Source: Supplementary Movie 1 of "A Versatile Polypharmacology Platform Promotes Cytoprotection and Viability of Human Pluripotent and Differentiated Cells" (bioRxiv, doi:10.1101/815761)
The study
The authors screen small molecules, singly and in combination, on human pluripotent stem cells that have been dissociated into single cells, a step known to be stressful for them, and test how the compounds affect the cells.

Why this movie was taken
It compares single compounds with their combination by live imaging. Human embryonic stem cells (line WA09) were dissociated with Accutase and plated on vitronectin in E8 medium. Four labelled panels: DMSO (solvent control, top left), Chroman 1 (ROCK1/2 inhibitor, top right), C+E (Chroman 1 plus Emricasan, bottom left) and Emricasan (pan-caspase inhibitor, bottom right). Greyscale transmitted-light images, probably phase contrast; no fluorescent marker is described. 10x objective, one frame every 10 min; printed clock 0 to 1420 min. The delay between plating and 0 min is not stated. Doses are not stated for this movie. Scale bar 25 µm (printed as "µM" in the legend).

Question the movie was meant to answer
How do the shape, behaviour and fate of dissociated cells compare over about a day under the four treatments?

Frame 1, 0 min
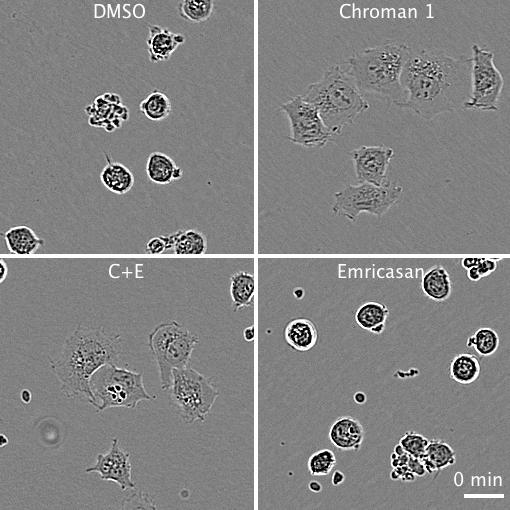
Human embryonic stem cells normally live as a tight epithelium, where E-cadherin junctions hold neighbours together and help restrain contractility. From other work, Accutase dissociation breaks those contacts and drives Rho–ROCK activity. ROCK raises myosin II tension in the cortex, so the membrane blebs, spreading on vitronectin (through integrins) is opposed, and many cells go on to die by caspase-dependent apoptosis. Caspases can also cleave ROCK1 and intensify blebbing. The panels therefore separate two steps: Chroman 1 blocks the contractile drive, Emricasan blocks the caspases, and C+E blocks both.

The treatments have already diverged by 0 min, so the cells had evidently been responding for some time after plating. Under DMSO most cells remain compact with small blebs, and one has broken up into a cluster of vesicles, probably apoptotic. Emricasan cells are also mostly round, some blebbing, among small fragments; caspase inhibition alone has not released them to spread, which fits high cortical tension lying upstream of, or parallel to, caspases. With Chroman 1, and in most C+E cells, the cells lie thin and flat with broad, ragged margins, and several touch neighbours. One C+E cell holds a cluster of prominent vesicles, possibly vacuoles or engulfed debris. Survival cannot be judged yet.

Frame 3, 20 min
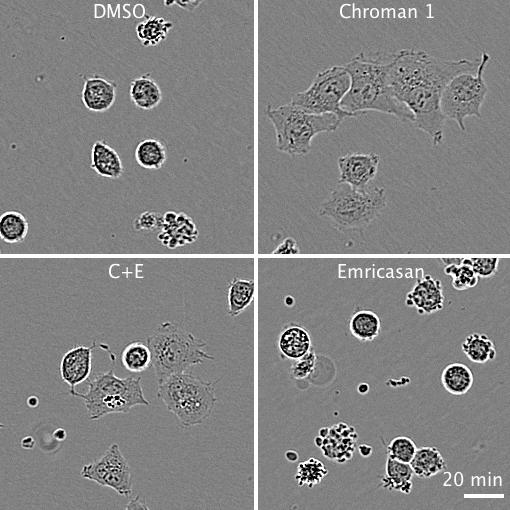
Dissociated cells under DMSO and Emricasan are going through bouts of violent blebbing, and some come back from them. The DMSO cell I called probably apoptotic has, over 20 min, drawn in its vesicle-like blebs and become smooth and compact, so that reading was wrong. Meanwhile the cell beside the small blebbed one has burst into blebs. Several Emricasan cells also start blebbing, while a heavily blebbed one in the lower cluster largely smooths out. Cortical contraction can evidently surge and relax, probably through bursts of Rho–ROCK–myosin activity, without needing caspases if Emricasan blocks them fully. Blebbing alone therefore does not show death.

Chroman 1 cells stay spread and the upper group joins into one continuous chain, including the formerly separate end cell; whether cadherin junctions have formed cannot be seen. Most C+E cells remain flat, but one broad cell retracts into a compact body trailing thin strands, possibly entering mitosis or losing adhesion. The rounded cell beside it drifted in and is probably loosely attached.

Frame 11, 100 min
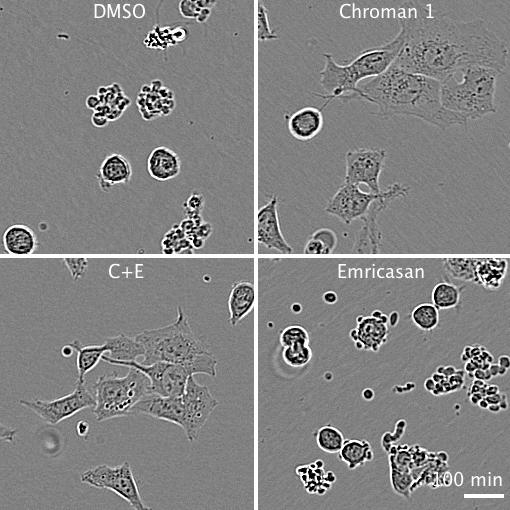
Cells in the Emricasan, C+E and probably DMSO panels are dividing, so even violently blebbing cells can be alive and cycling. Under Emricasan, the heavily blebbed cell above the lower cluster smooths, blebs again, rounds up by 60–70 min and is two cells by 90 min. Two others have divided, and a fourth is now cleaving. Their daughters stay round or bleb; one pair briefly elongates, then blebs again by 60 min, so cytokinesis gives no lasting relief from contractility. The lower cluster, however, spreads from 30 min and is largely flat and angular by 70–80 min before bursting into blebs at 90 min. Adhesion is thus possible with ROCK active, but not held. In DMSO, the burst cell near the bottom apparently rounds, divides around 60 min and returns to blebbing, while the uppermost, beaded cell pushes out a dense lobe at 70 min and stays compact, possibly dying.

In C+E, the retracting cell was indeed entering mitosis: it is round at 30 min, and two daughters are spread by 50 min. Its rounded neighbour, which I called loosely attached, flattens into the group by 60 min. Low ROCK activity probably allows rapid re-spreading on vitronectin. Chroman 1 cells consolidate into a broad sheet, while one end cell rounds up on a thin tether, probably for mitosis. Survival differences remain unresolved.

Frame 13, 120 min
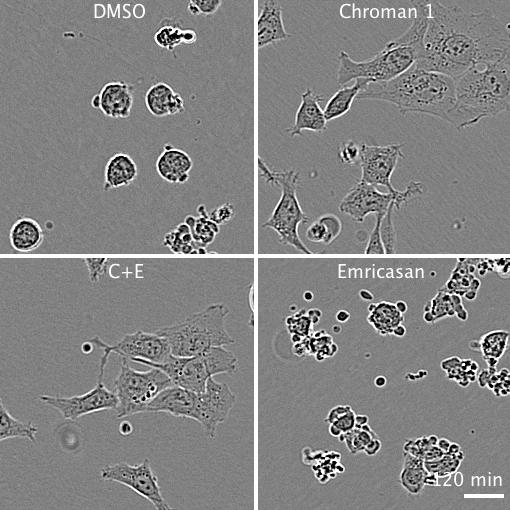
Division now gives a direct comparison of what ROCK does after cytokinesis. Under Chroman 1, the tethered cell was indeed in mitosis: by 110 min it is two compact daughters with fine processes, probably retraction fibres that kept them anchored. By 120 min both have elongated and begun to flatten, and one keeps contact with the upper sheet. Under Emricasan, the cleaving cell also gives two smooth daughters by 110 min, but both are blebbing by 120 min. Of the two smooth pairs seen at 100 min, the lower is covered in large blebs at 110 min; in the upper, one daughter blebs while its sister flattens with pointed corners, then blebs too by 120 min. So division itself works, and the lull after it is brief. Probably, when the mitotic cortex relaxes, active ROCK–myosin soon restores contraction, whereas inhibited ROCK lets integrin-based spreading win.

DMSO cells keep cycling: the two burst cells largely smooth out, while one smooth neighbour blebs at 110 min and mostly recovers. The uppermost cell stays dense and compact, possibly dying. C+E cells stay joined, and one narrow cell broadens against the group.

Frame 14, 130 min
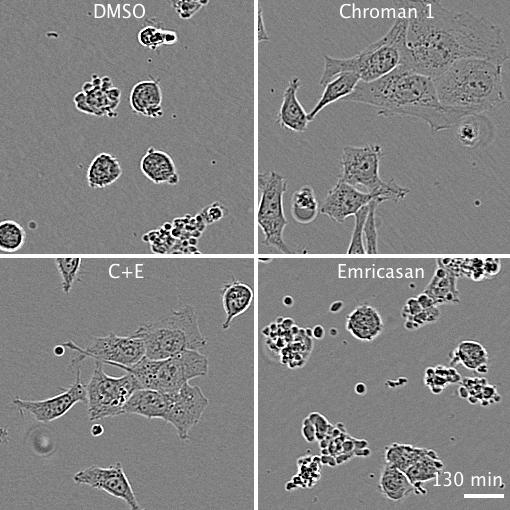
Dissociated cells without ROCK inhibition are switching individually between contraction and relaxation, which can flip within 10 min. Under Emricasan, the upper touching pair diverges again: one previously blebbing cell flattens with pointed, adherent corners, while its partner balloons with blebs. Nearby, a blebbing cell becomes smooth and round, perhaps in a lull or entering mitosis, and the lower cluster flattens as another pair bursts into blebs. These opposite changes in neighbours suggest that each cell's own Rho–ROCK–myosin activity sets the timing. The brief spreading suggests the adhesion machinery is intact and contraction overrides it. DMSO cells do the same: one nearly smooth cell erupts while the cell beside it smooths. The dense uppermost cell stays compact, so it may still be dying.

Chroman 1 daughters remain attached, narrowing into tapered shapes but not blebbing. A small rounded body leaves its place beside the lower group and a similar one appears below the sheet, probably loose dead cells or debris, so some cells may die despite ROCK inhibition. C+E cells stay spread and joined; a compact cell that has sat apart from the group, unspread, since the start now bears a tail.

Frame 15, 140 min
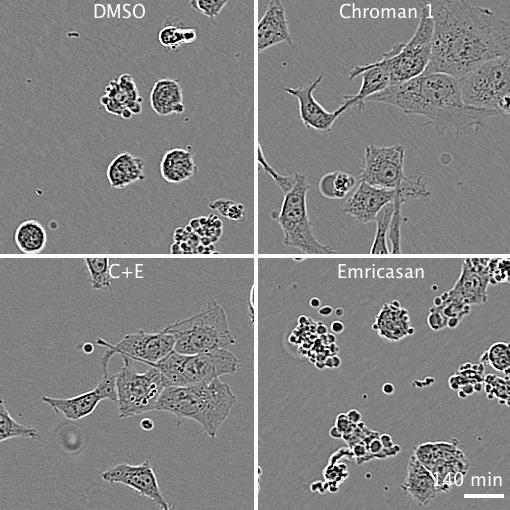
Without ROCK inhibition, cells keep cycling between contraction and brief adhesion. Under Emricasan, the smooth round cell is blebbing again after 10 min without having divided, which favours a lull over mitosis. The flattened cell of the upper pair stays spread, and its blebbing partner now has fewer, larger blebs around a flatter body. In the lower cluster, one cell thins centrally while its rim still blebs, and the touching group beside it flattens at a ragged edge. Contraction and adhesion thus probably compete within single cells. In DMSO, the burst cell is drawing in many blebs, and the dense uppermost cell still has not recovered.

With ROCK inhibited, change comes through protrusion: one Chroman 1 daughter arches between new processes yet keeps its link to its neighbour, and the narrow C+E cell widens its contact with the group. Both rounded Chroman 1 bodies moved independently of the panel-wide view shift, supporting loose attachment, probably as dead cells.

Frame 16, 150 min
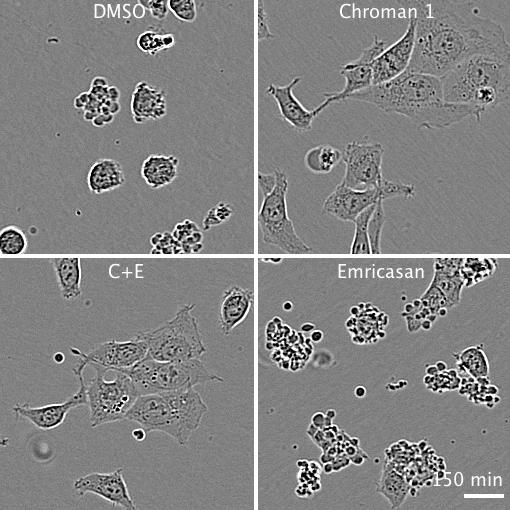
Without ROCK inhibition, the cells go through another round of individually timed contraction, and the pauses continue to be short. In DMSO, the upper burst cell becomes a rosette of large rounded blebs around a smaller body, so the bleb withdrawal I noted at 140 min did not last. Its smooth neighbour roughens along one side, while a cell below smooths its previously blebbed side. Under Emricasan, the cell that had thinned in the lower cluster erupts into blebs, yet the cell touching it stays flat with a pointed edge. A rounded cell beside two blebbing ones flattens into an angular shape. Spreading there is thus possible but unstable, probably because contraction soon overrides new integrin adhesions.

With ROCK inhibited, cells reshape without bursting. A Chroman 1 chain cell narrows into a spindle but keeps its contacts, and the C+E group stays joined, its tailed member now held by a thinner link. The dense uppermost DMSO cell still has not recovered.

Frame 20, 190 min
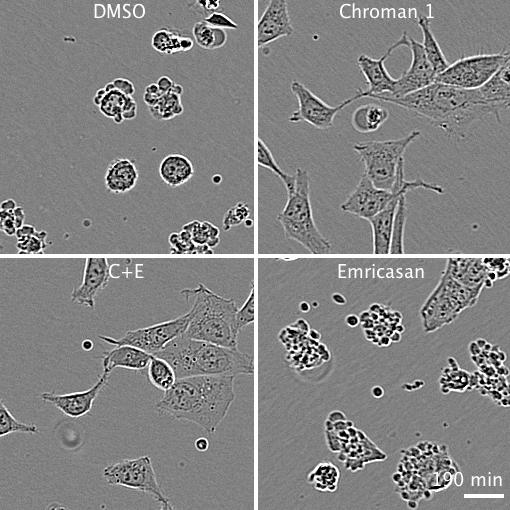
With ROCK inhibited, cells are dividing within their groups and flattening again without blebbing. In C+E, the vesicle-bearing cell retracts and rounds by 170–180 min; by 190 min it is apparently two daughters, one spreading and one compact, so its vesicles did not mark a dying cell. The Chroman 1 spindle cell I described as merely reshaping was probably dividing: it constricts at 160 min, is two bodies at 170 min, and both flatten by 180 min around a gap. A broad neighbour then narrows, leaving fine, probably retraction, fibres.

Under Emricasan, the end cell of the upper touching group steadily withdraws its blebs and lies flat by 190 min, so some cells recover without a ROCK inhibitor; cell contact may help. It is not sufficient, since the lower cluster calms at 170 min and blebs again, and the angular cell bursts at 180 min. In DMSO, the smooth round cell at the edge gives way to two blebbing bodies, probably daughters, while one burst cell smooths and stays round.

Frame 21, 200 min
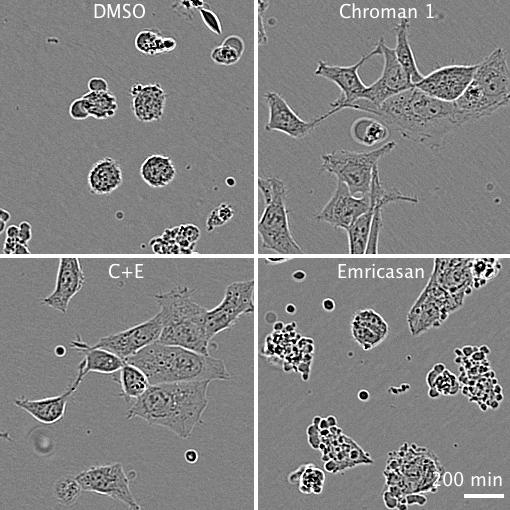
Emricasan cells are losing and regaining control of contraction again, and this weakens my 190 min reading that the end cell of the upper touching group had recovered. It stays flat, but blebs are returning along its free lower margin, so cell contact slows or limits contraction at best. Meanwhile the small, heavily blebbed cell beside that group draws in nearly all its blebs and becomes smooth and round, either a lull or mitotic entry. The large lower cluster smooths over its middle while keeping big blebs at one edge, suggesting that cortical tension varies locally.

DMSO cells show the same relaxation: one burst cell withdraws most blebs, and its neighbour keeps two large ones on a calmer body. Neither spreads, so relaxing for 10 min is not enough for stable adhesion.

ROCK-inhibited groups hold together. The compact C+E daughter extends a thin foot, probably the start of its spreading. A granular rounded body now touches the separate lower C+E cell; it may have drifted in.

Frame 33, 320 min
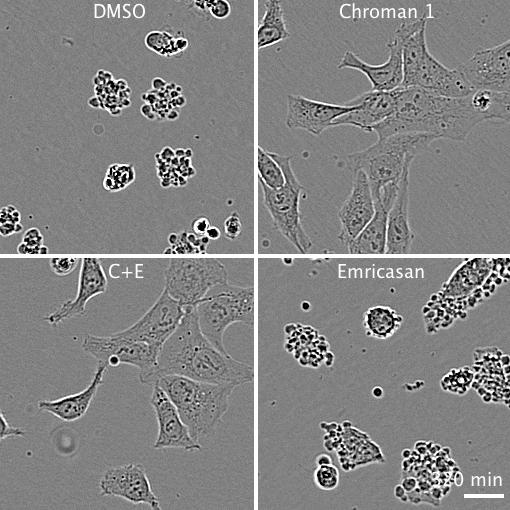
The treatments are drifting further apart: cells with active ROCK keep losing adhesion, while ROCK-inhibited cells are building epithelium-like sheets. Under Emricasan, the end cell of the upper group blebs progressively from its free edge and is covered by 320 min, so contact did not protect it, although its neighbour stays flatter. The large lower cluster stays calm from about 220 to 290 min, then erupts by 300 min, so lulls can outlast an hour. The smooth round cell blebs, rounds again by 260 min and remains undivided; mitosis is still possible. The small beaded body beside the triangular lower pair becomes a granular ball with a pale balloon by about 250 min and then stops changing while its neighbours keep reshaping. It is probably dead, so Emricasan does not save every cell, perhaps because this one was failing from the start.

In DMSO, three of the four central cells are now heavily blebbed. The fourth bursts by 270 min, then shrinks into a dense body, possibly apoptotic, though such cells have recovered before. A cell at the panel's lower edge throws out pointed, beaded arms at 300 min.

The two Chroman 1 groups make contact by about 250 min. A cell in the upper sheet rounds, divides at 270 min, and its daughters flatten by 290 min; the compact C+E daughter also flattens beside its neighbours. Low contractility probably lets chance contacts persist.

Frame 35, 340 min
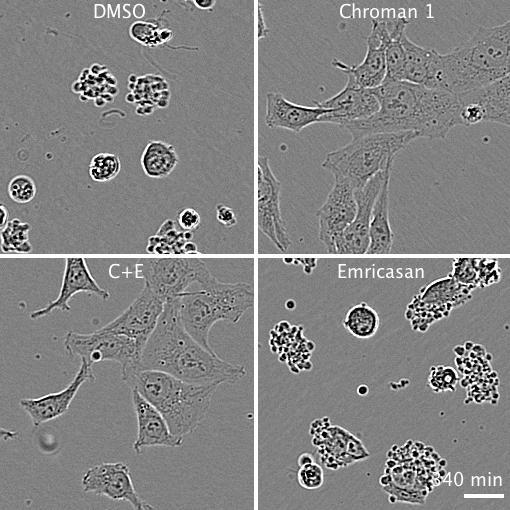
Cells without ROCK inhibition are still relaxing and contracting on their own schedules, and relaxing again fails to make them spread. In DMSO, one heavily blebbed central cell draws in nearly all its blebs by 330 min and is a smooth, rounded cell by 340 min, while the upper two stay covered. The dense neighbour becomes rounder but remains granular, so apoptosis is still unsettled. Under Emricasan, the undivided round cell reblebs at 330 min and is nearly smooth at 340 min. That reversal favours a lull over sustained mitotic rounding, although late mitotic entry remains possible. The large lower cluster keeps a flat margin opposite its blebs, and the pointed cell keeps its adherent corner, suggesting that contraction and adhesion can dominate different sides of a cell.

ROCK-inhibited cells remodel by protrusion and retraction. A Chroman 1 cell pulls in its free arm while keeping its neighbours, and the notch beside the adjoining broad cell closes. An upper C+E cell spreads a second foot, while the group stays joined.

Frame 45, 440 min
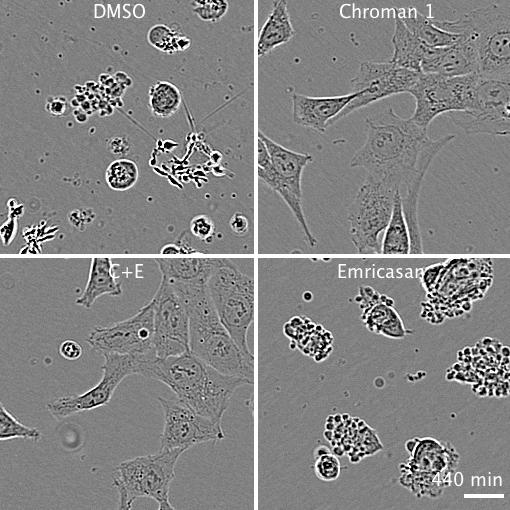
Without ROCK inhibition, the fates of DMSO and most Emricasan cells now separate clearly. In DMSO, the central cell that had just smoothed bursts into large blebs by 370 min, then breaks by 400 min into branched, beaded strands that remain at 440 min. Cells at the panel's edge fragment similarly. This is probably apoptotic disassembly, in which caspase-cleaved ROCK1 can drive fragmentation; unlike earlier blebbing, it has not reversed. The dense uppermost cell now carries a smooth, pale balloon, so it has very probably died. The upper-left central cell instead smooths, divides by 390 min and reblebs, so neighbours can still cycle.

No Emricasan cell visibly shatters this way, consistent with caspase blockade, although the granular, ballooned body beside the lower pair stays inert. The undivided round cell splits by 370 min, correcting my reading of a lull: it was entering mitosis. Both daughters bleb by 390 min, but one flattens by 440 min. A broad upper cell also stays flat from 390 min, though blebs persist beside it.

ROCK-inhibited cells keep reorganising: the lower C+E cell joins the group by 410 min, while a Chroman 1 cell retracts, perhaps for mitosis, opening a gap and narrowing the link between its two groups.

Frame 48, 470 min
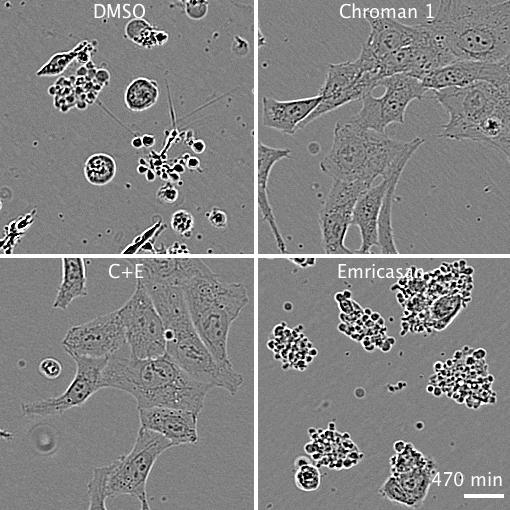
DMSO and Emricasan cells remain contractile, but only the DMSO cells break up. The branched, beaded DMSO remnant separates into discrete spheres by 470 min and does not re-form a cell body, which strengthens the apoptotic reading. Some of its neighbours stay intact: one smooth, round cell loses most of its remaining edge blebs without spreading. A dark, pointed body also drifts in against the burst cell, probably dying or poorly attached.

Under Emricasan, the two flat cells I described at 440 min had not escaped contraction: both erupt by 450 min. The smaller stays covered in blebs, while the broad upper cell regains a smooth patch by 470 min. The lower cluster also blebs over, then partly flattens, so blocking caspases probably preserves these cells without stabilising their adhesion.

In Chroman 1, a narrow lower cell broadens and the bridging cell reshapes around a small gap, keeping its neighbours linked. C+E cells stay spread and joined.

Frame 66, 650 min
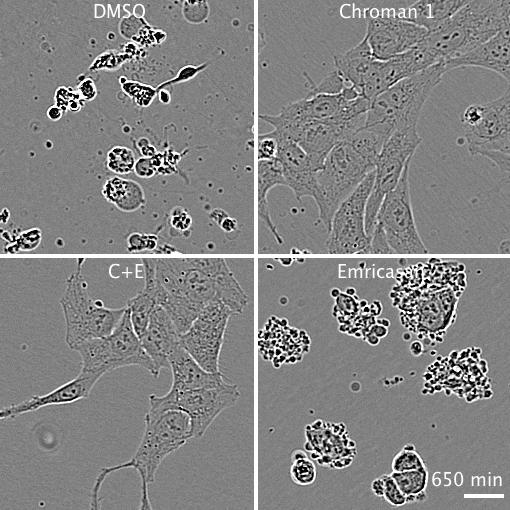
Death now sweeps through the DMSO cells, while most Emricasan cells endure just as much blebbing without breaking up. The upper DMSO cell that had been smooth blebs and calms again, splits into a few large lobes by 530 min, throws out long branched, beaded arms by 550 min, then pulls back into a granular remnant with separate beads. This is probably caspase-driven apoptotic disassembly, so its smoothness at 470 min was not recovery. The lower round cell, granular since about 320 min, balloons on one side from 510–520 min. The earlier remnant clumps and later swells too, suggesting membrane failure (secondary necrosis) in both. The long-blebbing upper-left cells shrink by 590 min and then fragment.

Under Emricasan, most cells stay blebbed but whole. The lower cluster blebs over by 620 min, then resolves into smooth, compact bodies by 650 min, so contraction remains reversible there.

Chroman 1 cells close gaps and join the left-hand cell into the sheet, although a gap opens on the opposite side. In C+E, a cell inside the group lines up a dark bar, probably its metaphase plate, at 520 min and is two daughters by 540 min, which stay in the group; some cells are drawn into long, thin tails.

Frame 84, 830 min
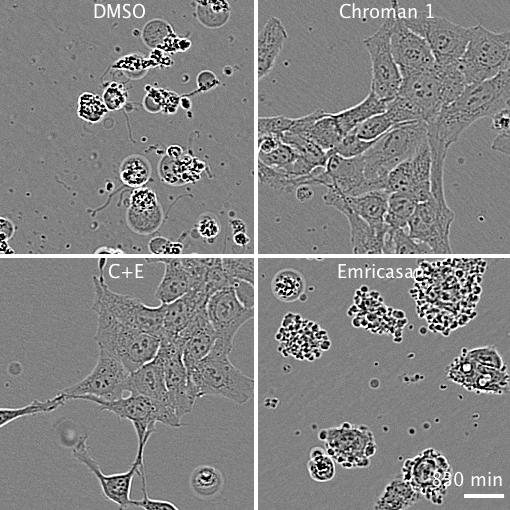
DMSO cells have reached an end state, while most Emricasan cells are still alive enough to keep reversing their contractions. No DMSO cell spreads, divides or resumes cyclic blebbing. The granular remnants hold their places beside enlarging, pale balloons, and the dark, tailed body also swells into one, supporting my suspicion that it was dying. This fits secondary necrosis: the membranes of uncleared apoptotic cells fail and take up water.

Under Emricasan, the large upper cluster blebs over by 710 min, partly smooths at 740 min and is covered again by 770 min. The right-hand cluster flattens at 670 min, blebs over by 700–710 min, flattens at 720 min, blebs over at 760 min and is partly flat again from 770 min, with bright vesicles that may be vacuoles or engulfed debris. The leftmost cell never calms. Caspase blockade thus appears to spare most cells without curbing contraction.

ROCK-inhibited cells divide repeatedly inside their groups. In Chroman 1, one shows a probable metaphase plate at 680 min and is two cells by 700 min; others divide near 760 and 770 min, and the sheet packs more tightly. In C+E, an edge cell divides by 680 min and a lower one by 760 min, whose outer daughter spreads on a thin neck of strands. Low contractility thus still permits mitotic rounding, cytokinesis and retraction.

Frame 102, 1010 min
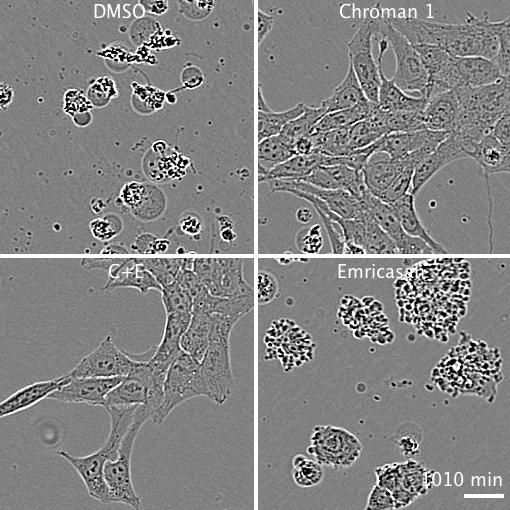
Emricasan cells keep contracting and relaxing while the ROCK-inhibited groups remodel as tissue, so sparing cells from death and restoring adhesion remain separate effects. Under Emricasan, the right-hand cluster blebs over by 860 min, flattens by 890 min, blebs again, then partly flattens at 950 min and keeps a thin corner at 1010 min. Its bright vesicles persist throughout, favouring vacuoles or engulfed material. The leftmost cell calms briefly at 890–900 min, then reblebs. A second ballooned remnant beside the lower cluster probably drifted in; the first has kept its place there.

In Chroman 1, a cell inside the sheet rounds at 970–980 min around a central bar, probably its metaphase plate, and is two cells by 990 min that flatten by 1010 min. A gap opens above it, while neighbours keep their links.

Mitosis also reshapes C+E: a cell bridging the group's margin rounds by 950 min, splits at 960 min, and its daughters part to either side by 970 min, leaving a deep bay. Elsewhere the thin neck I noted at 830 min becomes a broad connection as the lower cells widen, probably through protrusion and sustained adhesion.

DMSO remnants stay dead: one gains a pale balloon, and a rounded one is lost between 870 and 880 min, probably detached.

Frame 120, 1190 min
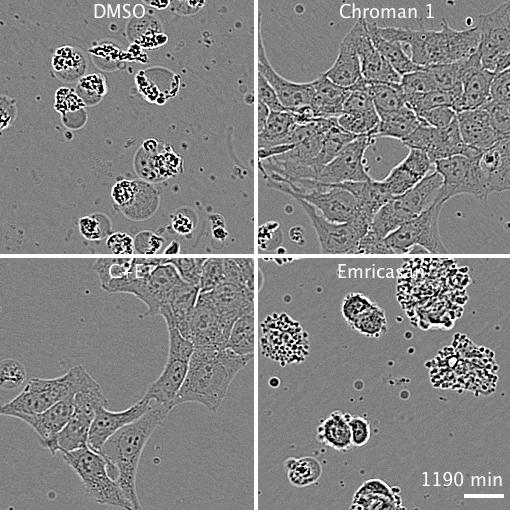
Emricasan cells still swing in and out of contraction almost a day after dissociation, so blocking caspases keeps most of them active without giving them stable spreading. The lower cluster smooths at its rim by 1040 min, resolves into two unequal bodies by 1070 min, blebs over at 1100 min, then smooths and reblebs. The upper middle cluster smooths at 1020–1030 min, blebs for most of the next two hours and is a smooth pair from 1170 min, while the right-hand cluster keeps a flat margin beside its blebs. A smooth, rounded cell stands out in the large upper cluster at 1130 min, perhaps mitotic, before blebs return. The drifting ballooned remnant disappears by 1130 min, supporting loose attachment; the resident one stays.

Chroman 1 cells close the upper gap by about 1050 min, but a new hole opens in the continuous lower sheet at 1180 min, probably as a cell retracts. In C+E, the cell bridging the bay and the lower group shows a probable metaphase plate at 1120 min and is two cells by 1140 min, leaving a narrower link. The outlying spindle cell shortens and broadens against its neighbours. In DMSO, one tethered remnant becomes a balloon rimmed with granules, probably further swelling after membrane failure.

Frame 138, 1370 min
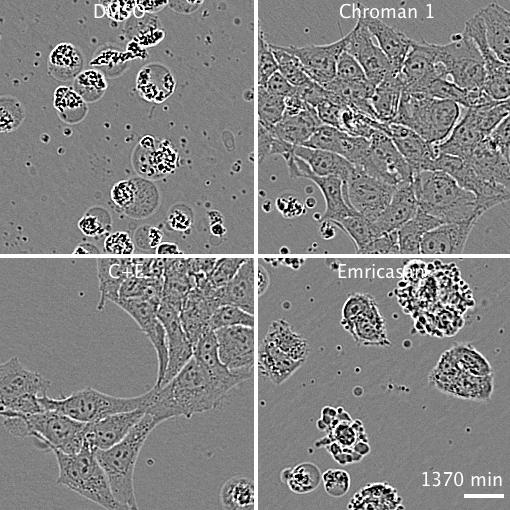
Some Emricasan cells are now restraining contraction long enough to spread for hours. The leftmost cell, blebbed for most of the day, puts out a thin edge at 1220 min and lies flat and angular from about 1240 min. The upper middle pair blebs over at 1240 min, then smooths from 1260 min and extends a pointed foot, while the right-hand cluster flattens from 1310 min. Caspase blockade probably buys time for ROCK–myosin activity to subside and integrin adhesions to build, though earlier flat cells have relapsed. In the lower cluster, the larger cell rounds and apparently divides, giving three smooth bodies at 1310 min that burst into large blebs by 1340 min. These cells still cycle, but contraction returns after division. A further ballooned body settles beside the inert resident one from 1250 min, probably having drifted in.

Chroman 1 cells close the large hole by 1280 min. The patch of bright, granular material within the sheet, where a granular body was already lodged, widens from 1220 min, perhaps from a dying cell or settled debris. C+E groups stay linked. DMSO remnants remain dead.

